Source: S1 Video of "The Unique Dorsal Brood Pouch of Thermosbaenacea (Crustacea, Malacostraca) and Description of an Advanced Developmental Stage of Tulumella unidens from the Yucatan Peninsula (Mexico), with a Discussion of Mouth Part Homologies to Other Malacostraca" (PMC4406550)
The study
Thermosbaenacea are small crustaceans of subterranean waters whose females carry their young under an enlarged carapace that serves as a brood pouch on the back. The authors collected an egg-bearing (ovigerous) female of Tulumella unidens from an anchialine cave (cenote) on the Yucatan Peninsula, Mexico. They filmed her alive, then fixed her and studied her and her young by light and scanning electron microscopy.

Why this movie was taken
It is part of the record of the live animal before fixation. One untreated wild female is in a Petri dish in the lab, within the first few hours after capture, filmed through a dissecting microscope with a Nikon D800 under LED light. There is no stain or fluorescent marker; the animal appears pale on a dark background. The large rounded carapace/brood pouch contains advanced developmental stages. The body also has antennae, thoracic limbs (thoracopods) with outer branches (exopods), a pleon and, at its end, uropods. Single view, with magnification and orientation differing between the first and last frames. Recording was at 60 frames per second; the time between frames in this file is not stated, and there is no clock or scale bar.

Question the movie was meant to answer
How does a live brood-carrying female hold her body in the dish, and what movements, if any, do her body and limbs make?

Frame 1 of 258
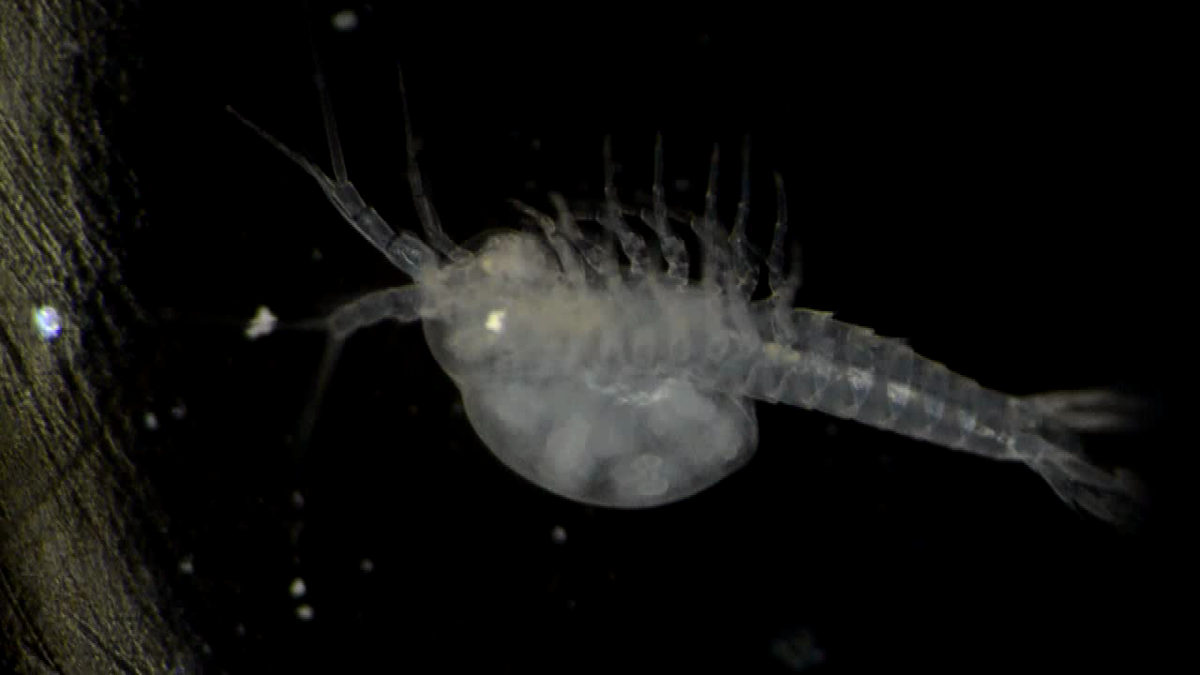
This is a brooding female *Tulumella*, whose carapace has become a nursery on her back. The fold swells into a thin-walled dome holding several pale, rounded masses, probably the advanced young or parts of them, packed closely together. Their individual limbs and boundaries can't be resolved here. Her unpigmented body, typical of life in dark groundwater, lets scattered light reveal the brood through the cuticle.

In thermosbaenaceans generally, the space beneath the carapace also serves respiration, and beating mouthpart appendages (the maxilliped epipods) pass water through it. A brood kept there would probably share that water flow. The thoracopods, with their exopods, normally drive walking and swimming, the antennae probe the surroundings, and the jointed pleon and uropods help in steering or sudden flexion.

She is seen in side view, with her limb-bearing belly opposite the pouch. Since the camera probably looks down into the dish, she may be resting on her flank, so this need not be her natural swimming posture. Her pleon is nearly straight, her uropods are spread, her antennae reach forward, and her thoracopods stand out in a spaced row. The film now tests whether she holds this posture and which parts move; one frame cannot tell a resting limb from one caught mid-beat.

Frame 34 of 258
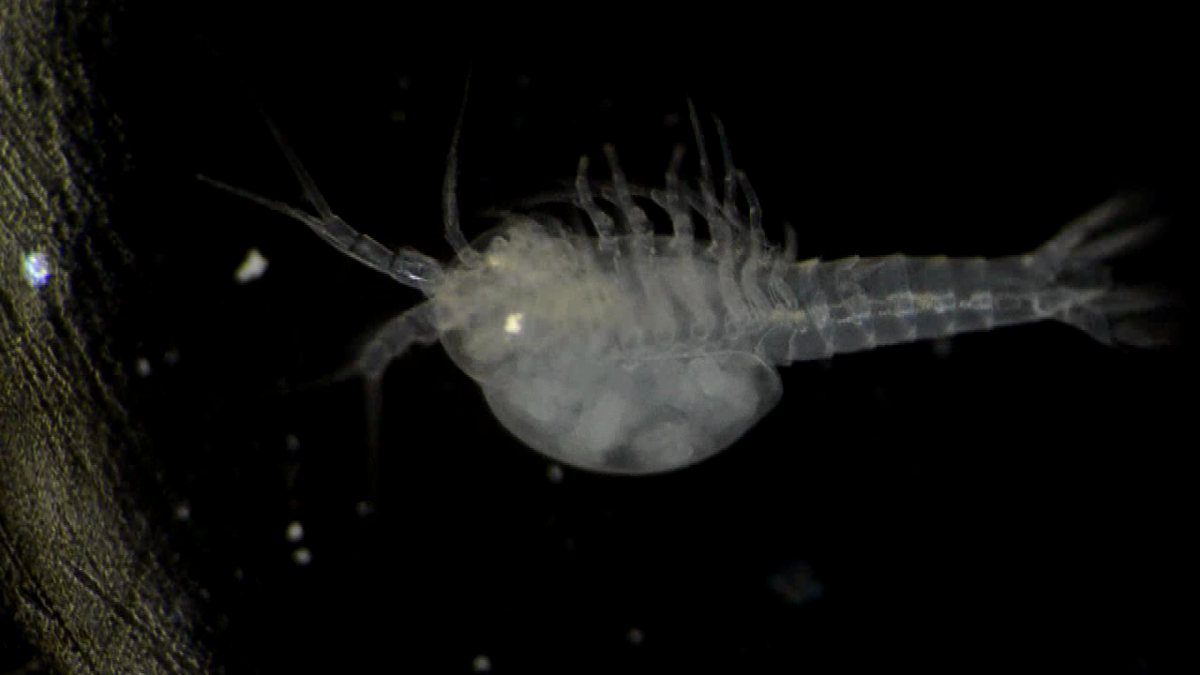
The female is actively beating her thoracopods, which settles the earlier doubt: those legs were not simply at rest. The hindmost leg swings back toward the pleon, several rear legs then fan backward together, and they later stand up again while the front ones remain more upright. Neighbouring legs are therefore often at different points of their stroke. This fits a wave passing along the row; many swimming crustaceans beat in order from tail to head [PMC6837200], but overlapping legs hide the order here.

The beating hardly moves her forward. Instead her trunk pivots slightly and her pleon swings further, by roughly 20 degrees, from the pouch side toward the leg side, probably through its flexor muscles. The uropods draw together, then spread, perhaps changing drag as they would when steering.

Late in the interval both antennules, the stout stalks with paired flagella, flick at once: the leg-side one swings toward the legs while the pouch-side one folds back along the pouch, and both soon re-extend. The slender second antenna sweeps back over the head earlier, by itself. She is probably sampling the water.

The pouch and brood travel with her trunk; no independent movement of the young is resolved.

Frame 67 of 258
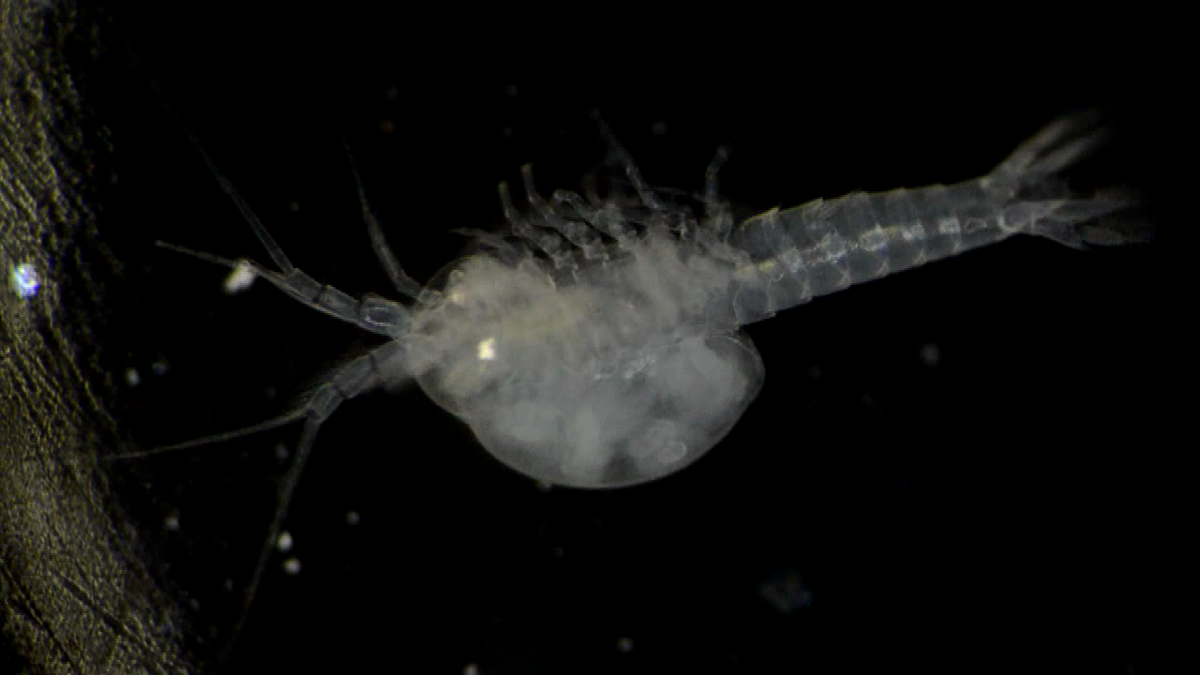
The female keeps beating her thoracopods nearly in place while her whole body turns, tail toward the leg side. Her pleon leads: it bends that way early on, mostly at its joint with the trunk, as flexors there would do. Her trunk then catches up, turning about 15 degrees over the interval while the pleon gains rather less, so the early bend is largely undone. Uneven leg thrust could turn the body; extensors near the pleon's base could explain the straightening. The pleon dips back briefly near the end and recovers. Against nearby particles she advances only slightly toward the dish wall.

Her legs fan out, stand upright again, and finally separate: the front ones fold headward while two rear ones remain raised. This strengthens the case for staggered strokes, but their order still cannot be traced. The pouch-side antennule flicks alone near the end, shrinking to a stub as it folds back and then re-extending with its two long flagella spread, so the pair need not act together.

A pale, broken line along the pleon is probably the gut. Its patches become more distinct, which could mean shifting contents or just slight body roll. The brood still shows no movement of its own.

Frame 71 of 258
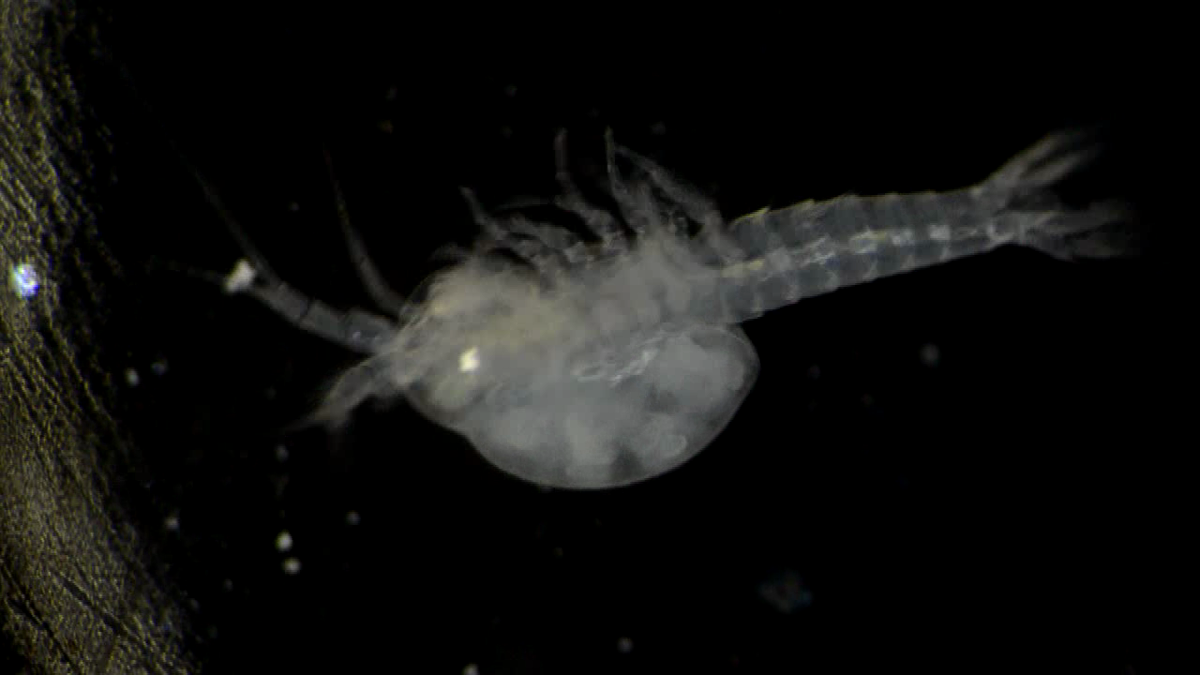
The female cycles her legs while her trunk stays almost still, then her body turns abruptly at the end. The hindmost legs, upright at first, swing headward and arch over their neighbours, probably a recovery stroke that resets them for the next backward push. The front legs fold down toward the head while two middle ones stand tall. Legs at opposite phases give partly cancelling pushes, one possible reason that beating brings so little travel.

In the final step her head edges toward the dish wall and her pleon drops slightly toward the pouch side. The pouch-side antennule shrinks to a stub, and the antennule on the leg side blurs. Since both had just been extended and the earlier flicks began the same way, this is probably the start of another flick, timed with the body's turn. A folded bright structure between trunk and brood also becomes clearer, which suggests a slight roll. Unbalanced leg thrust could cause it, as could trunk muscles. The brood masses keep their arrangement, carried passively.

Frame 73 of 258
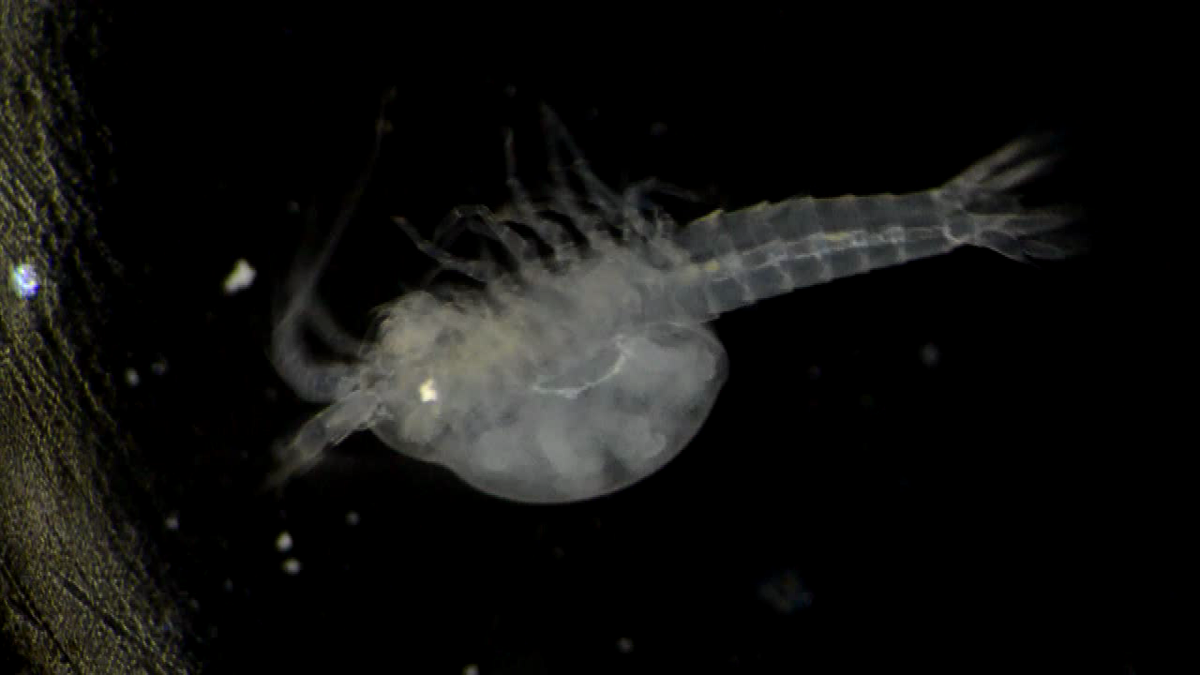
The female now makes a real, though small, advance: her head lunges toward the dish wall by about a tenth of her head-and-trunk length and tips to the pouch side, and her trunk follows past particles that stay put. Her pleon largely keeps its direction, so its angle with the trunk changes slightly, its extensors perhaps resisting the turn.

Both antennules flick during this lunge. The leg-side one swings back toward the legs, its long flagellum trailing in a strong curve. Crustacean flagella generally lack muscles of their own, so muscles in the antennular stalk and water drag probably produce this shape. It had overlapped a particle beforehand, but whether it touched it is unclear. The pouch-side antennule folds to a stub and begins to re-extend. Flick and lunge come together, so sampling the water may accompany moving, or both may belong to one startle-like jerk; nothing seen triggers it.

Her front legs reach headward, middle ones stand tall, and the hindmost now extends toward the pleon, so thrust from staggered strokes probably contributes to the advance. The fold above the brood narrows to a curved line as the patchy line along the pleon becomes more continuous, favouring body roll over moving gut contents.

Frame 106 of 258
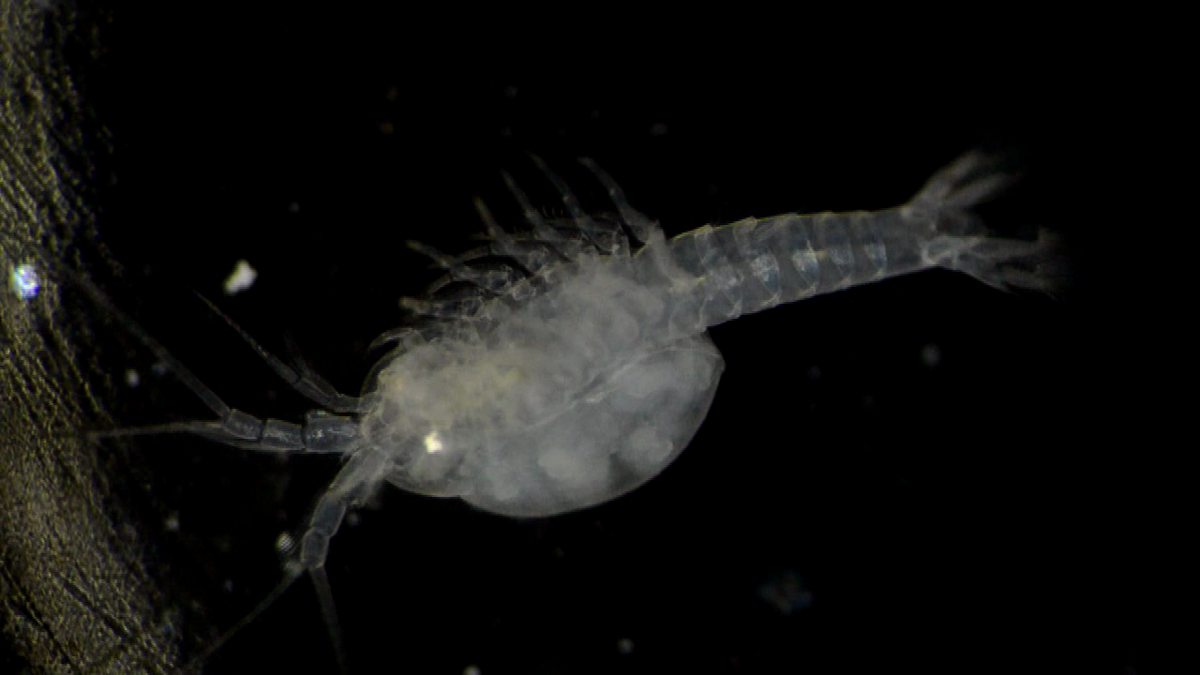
The female completes her flick, swinging both antennules forward, then settles into a quieter, head-out posture. The antennules re-extend within a few frames, and the second antenna, the slender one on the leg side, swings forward with them. The antennules' stout stalks show three articles and two flagella, while thermosbaenaceans' second antennae have a single flagellum [PMC7672030]. Antennules are typically chemical and touch sensors in crustaceans, so she is probably sampling ahead, but overlap with the wall does not prove contact.

Her trunk barely advances, though her head keeps tipping toward the pouch side before slowing to a stop. After the first few frames her legs almost stop beating. The rear ones sink gradually from tall and splayed into a graded row tilted headward, and by the end the whole row is nearly motionless. The flicking and the beating thus subside together, as though one bout of activity had ended.

A slow roll probably continues: the fold above the brood becomes a long, thin line, perhaps the carapace edge, and the pleon's line breaks into segmental patches. The brood moves with the carapace and shows no movement of its own.

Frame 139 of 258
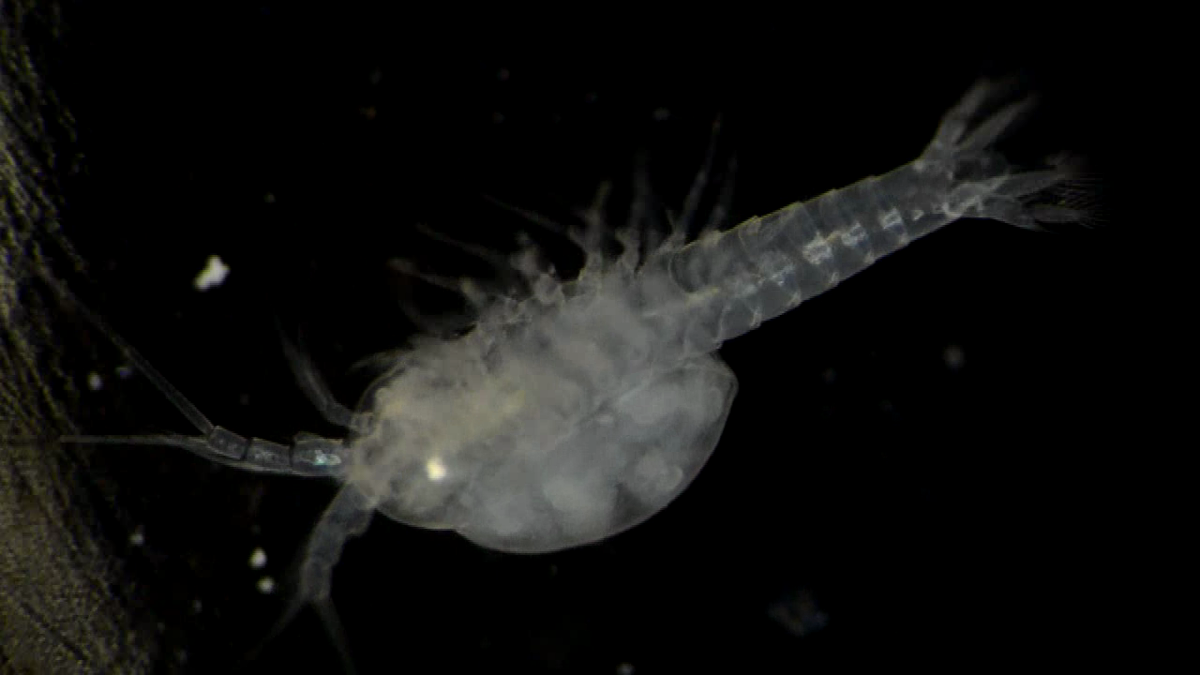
The female mostly holds her head-out posture, then breaks it with a bout of limb, antennular and pleon movement. For most of the interval her front legs are nearly motionless; only the rear legs curl over in one brief beat, then return to almost the same headward-leaning row. The stillness on both sides of that beat shows a true resting posture, interrupted by isolated strokes.

Late in the interval, the pouch-side antennule flicks back and the second antenna swings toward the legs, just as the rear legs rise upright and splay toward the pleon. The front legs still reach headward and the wall-facing antennule holds. Her pleon then flexes toward the leg side, with little matching trunk rotation, so flexor muscles near its base are the likeliest cause. The uropods remain spread. Allowing for a slight enlargement of the view, her head backs a little from the wall, perhaps because the strokes and flexion pull her unevenly.

Bright patches now repeat segment by segment in the pleon, so my gut reading is less secure; muscle or cuticle could contribute. The brood still rides passively.

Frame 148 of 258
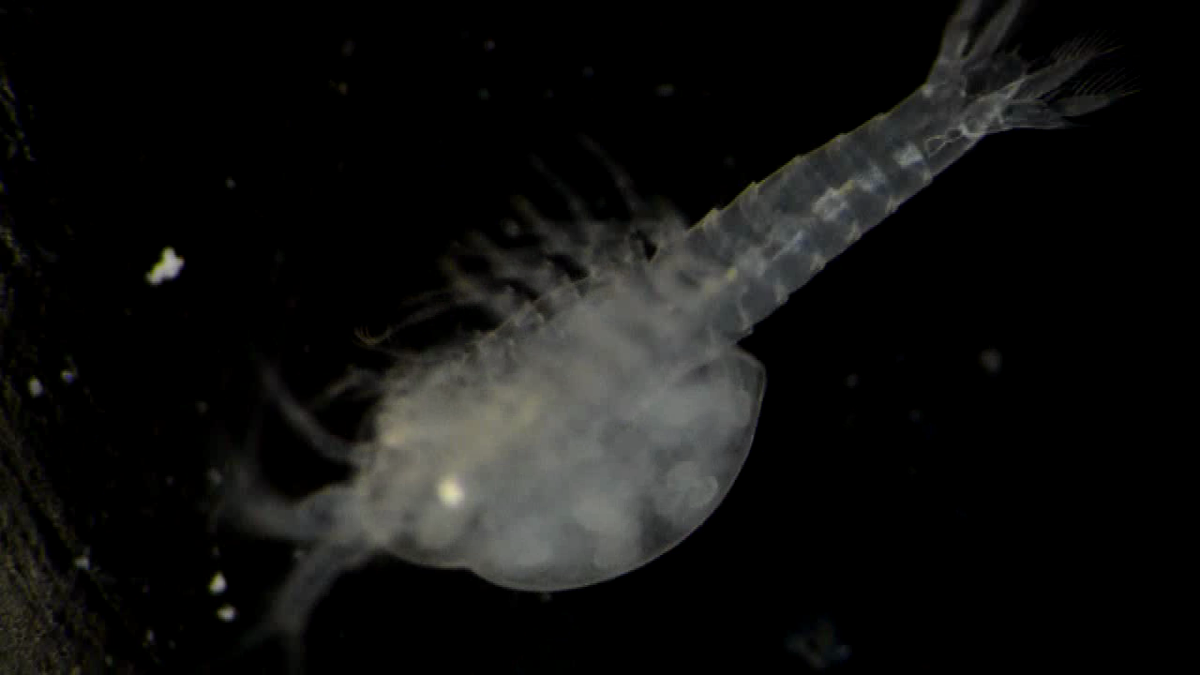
The female breaks off her head-out posture and backs away from the wall, apparently as one coordinated bout. For the first part of the interval she barely changes. Then her upright rear legs sweep headward and the pouch-side antennule briefly folds to a stub. Next, the antennule that had pointed at the wall swings abruptly toward the legs, then returns partway as a blur. These quick swings suggest active muscles at the antennular bases, flicking to sample water or withdrawing from the wall; no trigger is visible.

Once the camera's enlargement is allowed for, her head and trunk retreat slightly past the particles. Legs sweeping headward together would push her backward, so a shared recovery stroke is a likely contributor. Her pleon tilts about 15 degrees further toward the leg side. Her trunk turns the same way but much less, by roughly 5 degrees, so flexion near the pleon's base accounts for most of the swing. The uropods stay spread, and the brood is carried along without resolvable movement of its own.

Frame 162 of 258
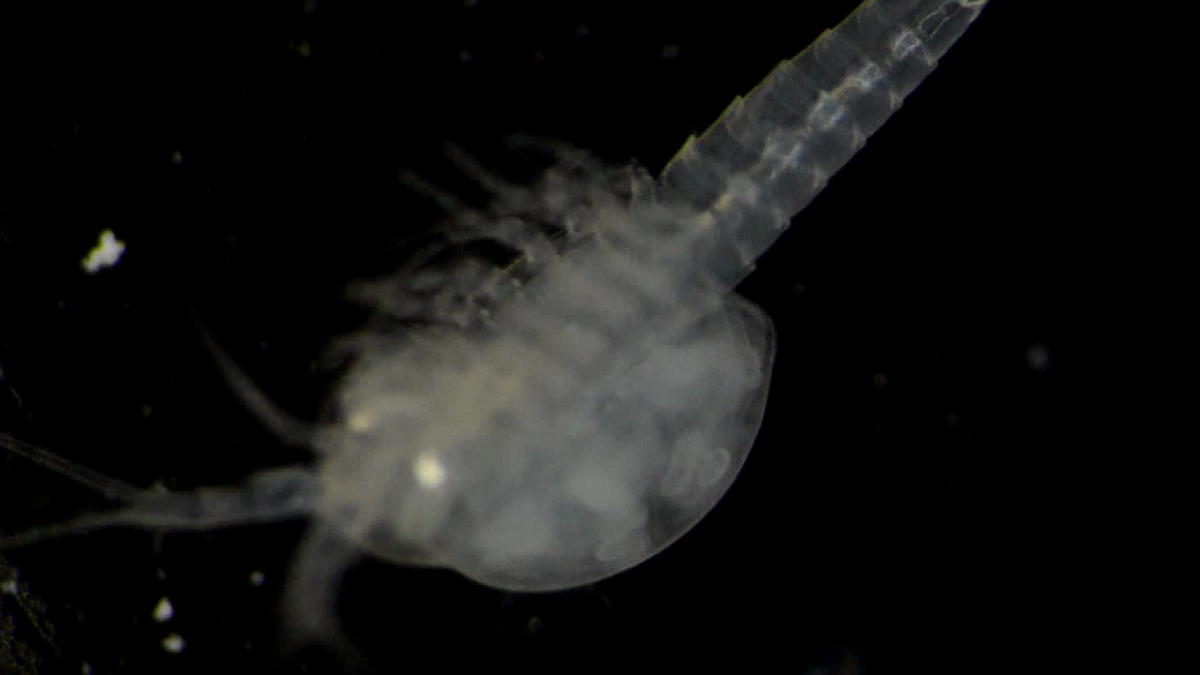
The female repeats the antennular swing, but this time without clearly backing away, which weakens my withdrawal idea and favours sampling of the water. The antennule aimed at the wall first re-extends, then sweeps toward the legs in a strong curve. It soon returns and holds forward with its two flagella spread. The pouch-side antennule stays bent and blurred, so the two appear to be controlled separately.

Her pleon flexes a little further toward the leg side, mainly in the middle of the interval. Her trunk keeps nearly the same angle, pointing again to flexors near the pleon's base. Meanwhile her legs splay upright, the rear ones bend over, rise again and finally lean headward: beating continues. Allowing for the enlarging view, her body drifts slightly leg-side rather than ahead.

Bands across her trunk, probably segments or their muscles, and curved outlines among the brood become clearer. The outlines could be folded parts of the young, but roll or focus could explain the change, so independent movement remains unproven.

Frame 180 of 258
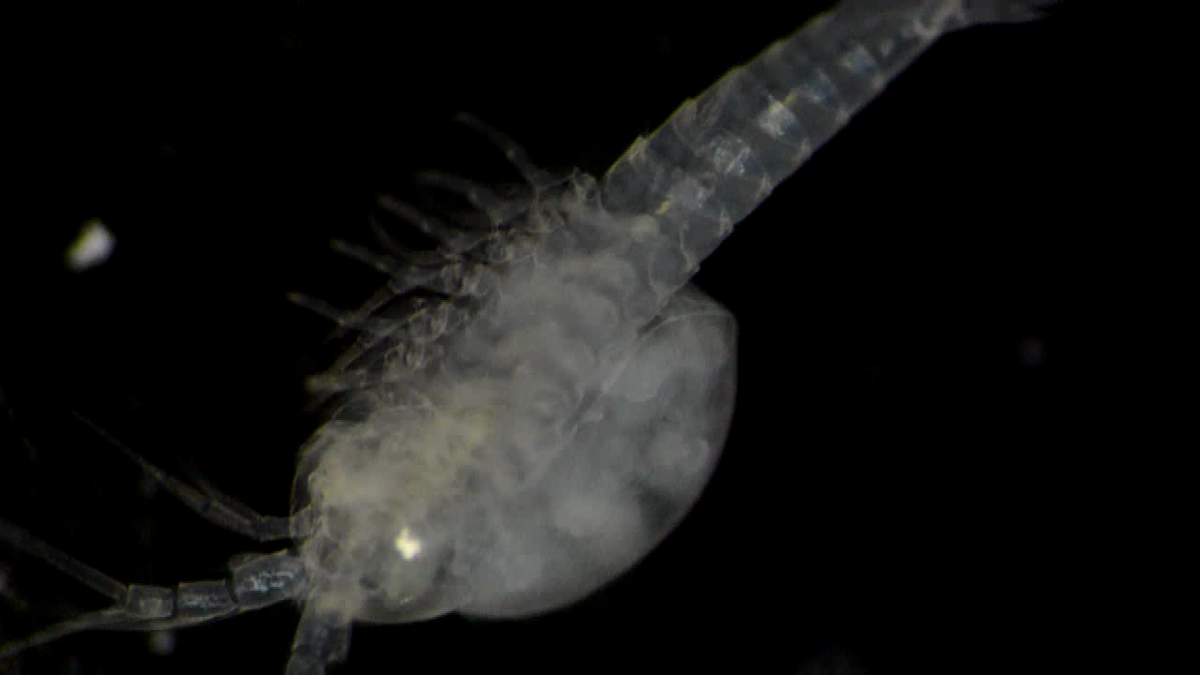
The female straightens out: her head swings toward the pouch side, mostly in the first two-thirds of the interval, while her pleon nearly keeps its direction and ends closer to in line with her trunk. Extensors near the pleon's base, or relaxation of the flexors, would undo the earlier bend, with uneven leg thrust perhaps turning the front end. She barely advances past the particle beside her.

Her leg beating dies down. The front legs settle into their headward lean while the rear ones fold over and re-extend more than once, and the row ends spaced and headward-leaning, the resting posture she has resumed before. The antennules now hold still, so flicking and beating again quieten together. The wall-facing antennule points forward, and its stalk, now in focus, shows three stout articles carrying two flagella. The second antenna swings somewhat forward.

Streaks inside that stalk are probably muscle. Separate blocks show in each pleon segment, but their shape alone cannot tell muscle from gut. The curved outlines in the brood fade as focus and roll change, so they give no evidence that the young moved.

